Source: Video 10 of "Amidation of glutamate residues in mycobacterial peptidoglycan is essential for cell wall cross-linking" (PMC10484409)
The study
The authors use CRISPR interference in Mycobacterium smegmatis mc2 155 to lower expression of murT and gatD. These encode an enzyme complex that amidates D-glutamate in cell wall (peptidoglycan) precursors. They follow the bacteria by time-lapse microscopy.

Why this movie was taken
It probably belongs to the set (S7-S10) of CRISPRi-MurT-GatD cells with the knockdown induced by anhydrotetracycline (ATc, 200 ng/ml), to compare with uninduced cells (S3-S6). The file has no caption, so the condition is inferred from file order. Bacteria sit in a microfluidic device with flowing 7H9 medium, under a 100x objective. Cells in these experiments were labelled with fluorescent D-amino acids (TADA, HADA), but the frames shown are a single greyscale panel that looks like transmitted light, with no visible colour. The printed clock runs from 00:00 to 24:00 (hours), 10 min per frame. Scale bar probably 5 µm, as in the paper's figures.

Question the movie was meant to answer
How do cells behave over 24 h under this condition, in growth, division and shape?

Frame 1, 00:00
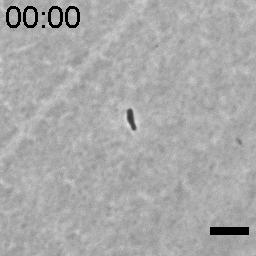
A single *Mycobacterium smegmatis* rod starts this experiment, with its wall still intact: it is a smooth, slightly bent rod, about 3 µm long if the bar is 5 µm, with no constriction, bulge or loss of contrast. That length suits a cell early in its cycle, probably recently divided. The density of its cytoplasm makes the contrast, so lysis should show as sudden fading. The small faint body off to one side is too indistinct to call a cell.

Mycobacteria are known to elongate by inserting new peptidoglycan near the poles, the old pole usually growing faster, then to build a septum and snap apart, roughly every three hours in rich medium. The precursor, lipid II, carries D-glutamate in its stem peptide, and MurT-GatD amidates it, GatD releasing ammonia from glutamine and MurT using ATP to attach it. In other bacteria, transpeptidases crosslink amidated stems far better, so depletion should weaken the mesh against turgor.

If this is the induced strain, as file order suggests, dCas9 blocks new transcription, but existing enzyme and already amidated wall must be diluted by growth. A normal shape now therefore cannot tell us whether knockdown has begun; growth and division over the coming hours will.

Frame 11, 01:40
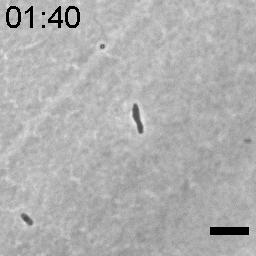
The rod is still building wall and elongating: it lengthens steadily from about 2.8 to 3.9 µm over 100 min while its width hardly changes. If growth is exponential, that means doubling in about 3.5-4 h, close to or slightly slower than usual for this species. New peptidoglycan is therefore still holding turgor. If ATc is present, remaining MurT-GatD and amidated lipid II probably still suffice, though uninduced cells would look the same. Without the D-amino acid signal, I cannot tell which pole grows faster.

A shallow waist has become clearer near midcell since about 01:10. In *M. smegmatis*, atomic force microscopy has shown that surface troughs mark future division sites, so this may be one, but a bend could look similar. No septum or separation is visible.

The short rod far from this cell appears only after 01:20, so flow probably carried it in; it is not a daughter. The small round body appearing then cannot be identified.

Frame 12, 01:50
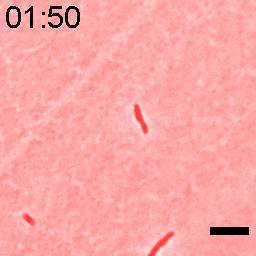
The tracked rod keeps its wall intact and is probably still elongating, but ten minutes of growth at its earlier pace would add only about 0.1 µm, too little to resolve here. It measures about 4 µm, has tilted slightly, and shows no bulge, fading or septum. The waist near midcell is no clearer than before, so whether it marks a future division site remains open.

Flow has probably delivered a longer, gently curved cell, absent ten minutes ago, far too soon for it to have grown there. More than 4 µm of it is visible before it leaves the field, so it could be a cell late in its cycle or one already elongated by delayed division; its history is unknown. The short rod, about 2 µm, has stayed put, while the small round body and the faint body have gone, probably washed away.

The sudden tint covers cells and empty medium alike, so it cannot be read as TADA incorporation into new peptidoglycan.

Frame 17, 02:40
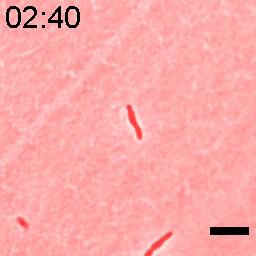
The tracked cell is still making enough sound wall to grow. It lengthens from about 4.0 to 4.7 µm in 50 minutes, the same doubling time of about 3.5 h as before. If ATc is present, any loss of MurT-GatD has not yet visibly limited elongation. Against the slowly drifting field, both poles seem to move outward by similar amounts, so no dominant growing pole can be picked out.

The shallow waist near midcell persists as the cell lengthens, and a second narrowing lies near one pole. This favours real surface troughs over a simple bend, but no septum or separation is visible. As the cell's starting age is unknown, division is not clearly late.

The long cell's visible tip advances along its axis relative to that drift, through elongation or sliding. The short rod stays about 2 µm long; at the tracked cell's rate it should have gained about 0.4 µm, so it is probably growing slowly, dormant or dead.

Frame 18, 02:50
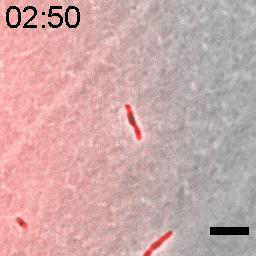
The tracked cell now carries label of its own, probably TADA built into its peptidoglycan. The medium signal that arrived at 01:50 is clearing from one side of the field, yet the cells still stand out against it. The earlier tint was therefore probably free TADA during a labelling pulse, now being rinsed away by flow, although uneven illumination could contribute. Some of the cell signal may still be adsorbed or unwashed dye.

In the tracked rod, both ends are strongly labelled, while a segment between one pole and the midcell waist is weaker. That pattern fits mycobacterial elongation near the poles, with older wall between, so both ends have probably been receiving new wall. The waist shows no distinct labelled band that would suggest a septum. Length stays about 4.7 µm, as expected over ten minutes.

The long cell is also labelled along much of its visible length. The short rod seems weakest at one end, but lies where medium signal remains, so its activity is unresolved.

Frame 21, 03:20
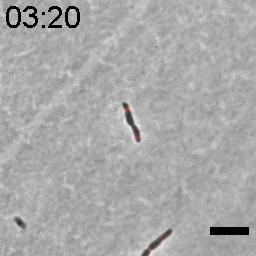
The tracked cell is still adding wall, mainly at one tip, and the end of the TADA pulse now shows where. With free label washed out, the pole farther from the long cell has gained a progressively longer unlabelled cap, and the labelled wall remains as a band behind it. The opposite end stays labelled nearly to its tip. This pulse-chase pattern indicates asymmetric elongation, the faster tip probably being the old pole, and replaces my earlier impression of equal outward growth. A slight offset between label and cell outline makes the cap's exact length uncertain.

The cell has reached about 5.1 µm, so any knockdown has still not visibly slowed growth. Its midcell waist looks sharper but carries no label; septal wall made after the pulse would be dark, so division may be starting unseen.

The long cell now has a distinct, faintly labelled constriction, possibly a septum. The short rod lost nearly all its signal, so it probably incorporated little TADA and is dormant or dead.

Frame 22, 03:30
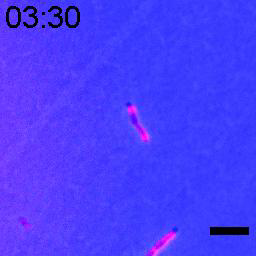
The cells are now bathed in a second signal, probably free HADA starting a new labelling pulse, while their older TADA-marked peptidoglycan stays in place. This signal fills empty medium as well as cells, so it does not yet show where HADA enters the wall; that should become readable after washout.

The tracked rod keeps its short TADA-free cap ahead of a labelled band, while its opposite end remains labelled to the tip, supporting the asymmetric elongation inferred earlier. The long cell's visible tip now also shows a small TADA-free cap, so that pole has probably added wall since the first pulse. The stronger TADA signal in ten minutes, without fresh dye evident, is more likely a display change than new incorporation.

The short rod again shows weak signal, so its apparent loss of label was partly a display effect, though it remains far dimmer than the others. No division or lysis is visible, and the waist and constriction are too indistinct here to judge.

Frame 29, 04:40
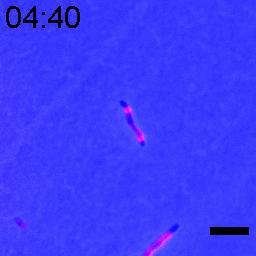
The tracked cell is now elongating from both poles. The TADA-free cap at the faster pole has roughly doubled to about 0.9 µm, and the opposite pole, still labelled to its tip at 03:30, begins to show a cap around 03:50-04:00 that has reached roughly 0.5 µm. The TADA-marked wall between them keeps its length, about 4.8 µm, while the cell grows from about 5.3 to 6.3 µm. Nearly all new wall is therefore polar, with little lengthening of the old sidewall. The late start resembles "new end take off", known in *M. smegmatis*, where the younger pole lags before growing fast; pole ages here are unknown.

The long cell's visible pole has also roughly doubled its cap, whereas the short rod still shows no growth.

Elongation of about 0.8 µm/h shows no clear slowing or bulging. The tracked cell has doubled its starting length without visible division, but this length alone is not abnormal. HADA signal still fills the medium, so incorporation remains unreadable.

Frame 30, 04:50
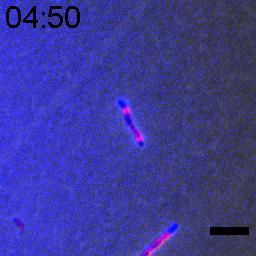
The cells have built HADA into the wall made at their poles, and the second pulse is ending: free HADA is clearing across the field from the same side as TADA did, so incorporated label begins to stand out. In the tracked rod, HADA is strongest in the TADA-free cap at the faster pole and appears weaker in the shorter cap opposite. Order of labelling thus runs from older TADA wall inward to newer HADA wall at the tips, supporting polar insertion on both sides with one pole still ahead. The long cell's visible cap is also strongly HADA-positive. Unwashed dye still surrounds the cells, so relative amounts are provisional.

The tracked cell's waist is distinct, but no clear HADA band crosses it, so there is still no sign of a septum. Its length, about 6.4 µm, has not measurably changed.

The short rod shows no comparable HADA-labelled cap, again suggesting inactivity, although it lies where free dye remains.

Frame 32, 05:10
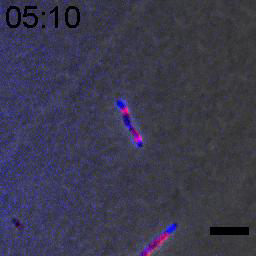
The cells keep HADA at their poles as free dye is rinsed away, so this signal is now much more securely read as peptidoglycan built during the second pulse. In the tracked rod, both tips carry HADA-rich caps outside the TADA bands, and the shorter cap now stands out clearly, confirming that both poles inserted new wall. The long cell's visible tip likewise keeps a strong cap.

The tracked rod probably also put HADA into its division site: a weaker local maximum now sits at the waist, above the wall on either side. Uninduced cells of this study (Videos 3 and 6, condition by file order) show a comparable or stronger labelled band where they later divide, so septal synthesis is the likeliest reading, though the signal here is faint. The TADA-poor segment between the faster pole's band and the waist holds broader HADA. In *M. smegmatis*, L,D-transpeptidases place most of such probe, along the sidewall as well as at the poles [PMC6231781], so this probably reflects remodelling rather than elongation.

The rod gains only about 0.15 µm in these twenty minutes, near the measurement limit, and no HADA-free tip is resolved yet. The short rod's HADA signal faded with the medium, leaving only weak TADA, which strengthens the case that it is inactive.

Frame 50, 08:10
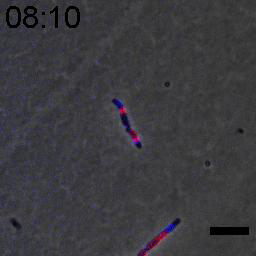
The tracked cell has slowed sharply, though its poles still insert wall. It gains only about 0.5 µm in three hours, from about 6.65 to 7.1 µm, versus roughly 0.8 µm/h before; the drop comes within about half an hour, and growth then continues at a slow, fairly steady 0.15 µm/h. With free HADA gone, both tips show label-free ends outside their HADA zones, so this newest wall is polar. The TADA bands separate by no more than about 0.1 µm: the old sidewall has hardly lengthened. The faster pole's tip now bends off axis, perhaps through uneven insertion.

The long cell's visible pole adds about 0.9 µm of HADA-free wall, also slower than before but faster than either pole here. Slowing in both fits MurT-GatD dilution under ATc, limiting crosslinkable precursor, although dilution alone should act gradually. Dye stress alone is a poor explanation: uninduced cells given the same two dyes (Videos 3 and 6, condition by file order) keep extending each outer pole at about 0.6-0.9 µm/h over these hours.

The waist persists without visible separation after eight hours. A cell of similar starting length in Video 6 had separated by about 06:10, at about 10 µm, so division here looks delayed in time, though the cell is also shorter. It shows no bulging or lysis. The short rod has lost its residual TADA signal without growing, so bleaching or probe loss is likelier than dilution.

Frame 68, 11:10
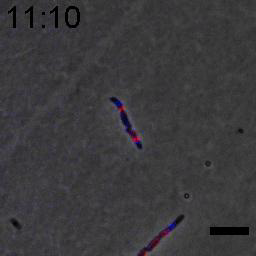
The tracked cell is probably beginning to divide while its growth stays very slow. It reaches about 7.5 µm, a gain of some 0.4 µm in three hours, and more than half of that appears across the waist: the two TADA bands, fixed near 4.1 µm apart until about 10:00, are now about 4.35 µm apart. The old wall between them had kept its length for hours, so the new distance most likely reflects new poles forming and parting there. A small notch and sideways step now mark the waist. Uninduced cells in Videos 3 and 6 (condition by file order) show just such a step as their daughters separate. In *M. smegmatis* daughters snap apart after septation and can stay joined at a hinge [PMC4999543], so an offset without a gap is compatible with division.

The outer poles add only about 0.1 µm each, with the HADA-free, hooked tip bending a little further off axis. The long cell's visible tip adds about 0.7 µm, less than in the previous three hours, and its own constriction also deepens into a notch. New wall still goes to the tips, so the rate of synthesis has fallen but its polar siting has not. If ATc is present, scarce amidated lipid II could limit crosslinking this way; uninduced cells given the same dyes still grow fast at this age.

Neither cell bulges or fades, so whatever wall is made still holds turgor. Patchier, dimmer TADA in the long cell could be bleaching or display. The short rod remains inert.

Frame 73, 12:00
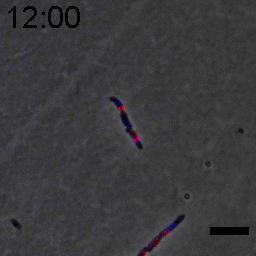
The tracked cell adds too little to resolve in 50 minutes, but the step at its waist sharpens, so its division is probably being completed. It stays near 7.6 µm, and at its recent pace of roughly 0.15 µm/h it should have gained only about 0.1 µm, so slow polar insertion and a complete stop look the same here. The hooked tip does not bend further, and the TADA and HADA zones keep their order; the TADA bands may part by a further 0.05-0.1 µm.

By about 11:50 the two halves are clearly offset, each ending beside the other instead of running on in line. Daughters of uninduced cells (Videos 3 and 6, condition by file order) look like this just after separating, so two sealed daughters lying against each other are likelier than one undivided rod, although no membrane or septum marker proves it.

The long cell's visible tip makes no clear advance beyond the small drift of the field. Its HADA zone looks slightly broader, but no free dye is present, so this is more likely channel misalignment than new labelling. With no bulging or fading, growth is restrained while the wall still holds turgor, as MurT-GatD depletion could cause if ATc is present. The short rod remains inert.

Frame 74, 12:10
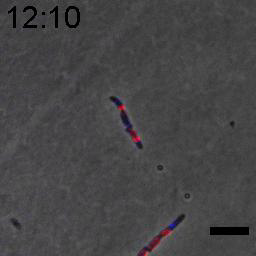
The cells show no resolvable growth over these ten minutes: the tracked pair stays near 7.6 µm from hooked tip to opposite tip, and the long cell's visible tip does not advance. At the recent pace only about 0.02 µm of polar wall would be expected, so this neither shows arrest nor rules it out. The step at the waist, probably the boundary between two newly separated daughters, persists unchanged. Neither cell bulges or fades, so the wall still holds turgor.

TADA stands out more strongly in both cells at once, as the whole field brightens and without free dye in the medium, so this is a focus or display change rather than new incorporation. The long cell's HADA zone is compact again, supporting the view that its broadening at 12:00 was misalignment. The order of labelled wall is unchanged: TADA inward, HADA outward, label-free tips.

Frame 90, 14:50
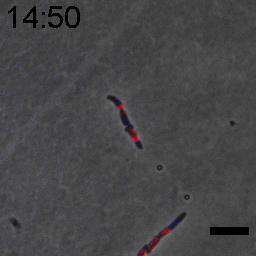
The two halves of the tracked cell now lie clearly stepped against each other, as newly separated daughters do in the uninduced Videos 3 and 6 (condition by file order). The body at the waist has widened from about 0.8 to 1.0 µm because each half ends beside the other, one new end showing on each side. This makes completed division, with the sisters still in contact, the likeliest reading; in *M. smegmatis*, sisters' new poles are known to stay in close contact after division [PMC6978421]. In the uninduced cells, however, such new poles slide well past each other within an hour or two, whereas here they have hardly extended since about 12:00.

The hooked outer pole is still elongating, only very slowly. Relative to its nearest TADA band, that tip gains about 0.2-0.3 µm in 2 h 40 min, roughly 0.1 µm/h, and the label-free end curves a little further off axis. The stop left open at 12:00 is therefore unlikely. The opposite pole adds little or nothing resolvable. The long cell's visible tip gains about 0.3 µm, about half its previous pace, and its own notch has become a sideways step, so it has probably divided too.

HADA looks weaker in both cells, but its zones do not lengthen, so growth is not diluting it; bleaching and display cannot be separated. Neither cell lyses. Growth, rather than division itself, is what looks most restrained, consistent with MurT-GatD depletion if ATc is present.

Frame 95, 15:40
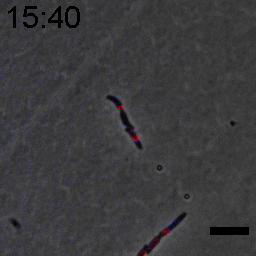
The cells hold their wall and turgor but add too little to resolve. The tracked pair keeps its length and hooked tip, and the long cell's visible tip does not advance. At the recent 0.1 µm/h, fifty minutes would add under 0.1 µm, so very slow polar insertion and a pause look alike.

The step at the waist persists from frame to frame, with the two halves side by side over a short overlap. It is therefore a real boundary, most likely between two daughters whose new poles abut, though no septum marker proves that they are sealed. The long cell is stepped and overlapping at its own notch in the same way, so both growing cells have probably divided once without their daughters moving apart.

HADA weakens and strengthens within this interval while no free dye is present, so its strength here follows display or focus and is poor evidence for bleaching or turnover. The TADA-to-HADA-to-unlabelled order is unchanged, and neither cell lyses.

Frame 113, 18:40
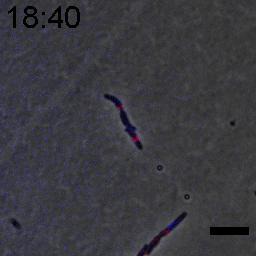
The tracked pair is still inserting wall at its hooked outer pole, at roughly 0.1 µm/h. That tip gains about 0.3 µm in three hours, so the pause left open at 15:40 is unlikely. The label-free end curves a little further, as uneven insertion around the tip would produce. The opposite pole and the long cell's visible tip hardly advance.

At the waist, both halves now end in a small projection, one on each side, and the overlap widens from about 1.0 to 1.1 µm. This is what two new poles growing slowly past each other would look like, and it matches divided, uninduced cells in Videos 3 and 6 (condition by file order), where the same arrangement appears and lengthens far faster. A bulge or branch from a stalled septum would more likely project on one side only, so it is less likely, though not excluded. New poles of *M. smegmatis* normally lag before fast growth [PMC6978421], but several hours with so little extension suggests that precursor or crosslinking limits them, as MurT-GatD depletion could if ATc is present.

The HADA channel strengthens over medium and cells together, most on one side, so the stronger signal, including at the waist, does not show new incorporation. Neither cell lyses, and the short rod remains inert.

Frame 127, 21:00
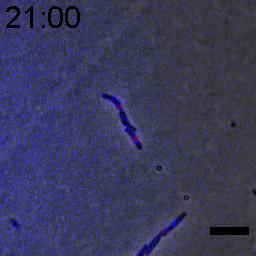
The tracked pair still builds wall at its hooked outer pole, but barely: that tip gains roughly 0.2 µm from its TADA band in 2 h 20 min, near the limit of measurement and no faster than before. The opposite pole and the long cell's visible tip do not resolvably advance, so the cells keep polar siting of new wall at a greatly reduced rate.

At the waist, the opposed projections look more sharply set off, and the overlap is now about 1.2 µm wide. The two halves lie offset and in contact, as sister cells with abutting new poles would. Slow extension of these poles therefore remains likelier than a bulge or a stalled septum, but without a membrane marker the seal between them is inferred. Weeks of growth are not needed to see the contrast: the uninduced cells (Videos 3 and 6, condition by file order) have become crowded microcolonies by this time, whereas here each founder has at most doubled in number.

HADA signal rises gradually, becoming grainy, over medium, both cells and the inert short rod, so it probably reflects amplified weak background rather than a new pulse or incorporation. TADA looks weaker in both cells, perhaps through bleaching or display. Neither cell lyses.

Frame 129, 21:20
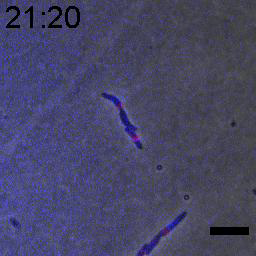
The cells keep their wall and turgor but show no resolvable growth over these twenty minutes. At roughly 0.1 µm/h the tracked pair's hooked pole would add only about 0.03 µm, and its tip moves no more than the slight drift of the field, so slow polar insertion and a pause again look the same. The opposed projections at the waist persist unchanged, and the halves stay offset and in contact. This suggests two daughters with nearly inactive new poles rather than a bulge giving way under turgor.

TADA stands out again in both cells, including near the long cell's notch, without fresh dye. The weaker TADA at 21:00 was therefore at least partly a display or focus effect, not good evidence for bleaching or loss of old peptidoglycan. HADA background rises and then falls across the medium within this interval, supporting amplified background rather than a new pulse. The short rod remains inert.

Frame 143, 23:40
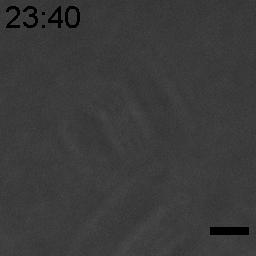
The cells stay intact through the last sharp view at 23:30, growing only at the limit of measurement. The tracked pair reaches about 8.8 µm tip to tip, the hooked pole having gained roughly 0.2 µm in two hours. At the waist, the two halves remain offset and in contact with a projection on each side, so the daughters inferred since about 12:00 have not moved apart. No second round of division is visible in either half.

The two TADA zones lie about 4.6-4.7 µm apart, centre to centre, against about 3.9 µm as the second pulse ended near 05:00. Most of that added distance appeared around 10:00-12:20, as the step formed, so it probably represents new poles at the division site; old sidewall itself need not have stretched. HADA drops from cells and medium together by 23:00, after rising at 22:10, so this is a display or detection change and not selective loss of HADA-labelled wall.

At 23:40 both cells vanish along with the inert rod and round bodies, leaving broad fringes roughly along the former cell positions. This is loss of focus, not lysis, so the cells' condition at this moment is unknown.

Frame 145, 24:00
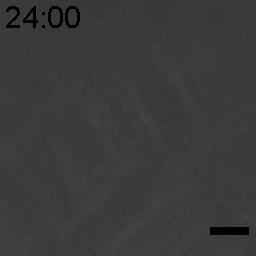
The cells' growth, division and survival cannot be read over these last twenty minutes, because they stay out of focus. Broad, faint fringes still lie roughly along both former cell axes at 23:50 and 24:00, shifting only slightly, so the cells have probably remained in place rather than washed away. This supports loss of focus over sudden lysis at 23:40, but cannot show that either cell is still intact.

The last secure state is therefore 23:30. By then the tracked cell had gone from about 2.8 to 8.8 µm overall and had probably divided once, at about 10:00-12:20, into two daughters that stay pressed together with new poles that barely grow. It elongated near 0.8 µm/h early on, then slowed to roughly 0.1-0.15 µm/h after about 05:30, with new wall placed at the poles. If ATc is present, this fits MurT-GatD dilution limiting amidated, crosslinkable lipid II: wall synthesis falls before the wall visibly bursts. Uninduced cells given the same dyes (Videos 3 and 6, condition by file order) form microcolonies over the same period, so dyes alone are unlikely to explain it; light or local stress in this field remains possible, with only two growing cells here.

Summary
Mycobacteria elongate by inserting peptidoglycan near their poles, then septate and snap apart, the sisters often staying joined at a hinge [PMC4999543]. MurT-GatD amidates D-glutamate in lipid II, which should help crosslinking resist turgor.

The tracked rod, about 2.8 µm long at 00:00, grew normally at first, reaching about 5.2 µm by 03:20. Two dye pulses, probably TADA (about 01:50-02:50) and HADA (about 03:30-05:00), placed its new wall mainly at both tips: TADA inward, HADA outward, label-free wall outermost, with a faint HADA maximum at the waist. Elongation fell from about 0.8 µm/h to about 0.15 µm/h soon after 05:00, then to about 0.1 µm/h, mostly at one hooked pole. The long cell slowed more gradually.

Between about 10:00 and 12:20 the TADA bands moved apart by 0.3-0.4 µm and the waist became a sideways step. By 14:50-18:40 each half ended in a small projection on opposite sides, and the long cell's notch did the same. Uninduced cells in Videos 3 and 6 show this arrangement when they divide, so both cells probably divided once. Both stayed unlysed to 23:30, the tracked pair spanning about 8.8 µm; focus was lost from 23:40.

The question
The movie answers partly. Growth slows greatly while new wall stays polar (05:10, 08:10, 15:40), division is late but probably happens once, and the new poles it creates barely extend, without lysis. Sealing of the daughters is inferred from shape, because no membrane or septum marker is shown.

Videos 3 and 6 are probably uninduced, by file order. Given the same dyes, their cells extend outer poles at 0.6-0.9 µm/h to about 10 h and form microcolonies. Videos 8 and 9, probably induced, also slow and multiply little. Limited amidated lipid II is therefore a reasonable cause, though the ATc condition is inferred, only two cells grow here, and the tracked cell's drop is more abrupt than dilution alone predicts. Fate at 24:00 is unknown.

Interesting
First, division seems less affected than the growth that should follow it. In Video 3 the overlap at the waist widens from 0.9 to about 1.25 µm in 80 min; here a similar change takes some ten hours. New poles normally lag before fast growth [PMC6978421], and scarce precursor may prolong that lag. Confidence is moderate that division occurred, low on the cause; a membrane dye and Wag31 fusion in induced and uninduced cells would test both.

Second, the faster pole curves as it slows, while the opposite pole stays straight; one pole in Video 8 curves too. Insertion may be uneven around the tip, or weak new wall may yield on one side. The hook is clear, its cause a guess. High-resolution D-amino acid labelling, Wag31 imaging and atomic force microscopy would help.

Third, the second outer pole shows a label-free cap only from about 03:50-04:00, then nearly stops, while the first continues slowly. Scarce precursor may favour an established pole. Confidence is low from one cell whose pole ages are unknown; pole-age tracking in many induced and uninduced cells, with murT-gatD complementation, would test it.

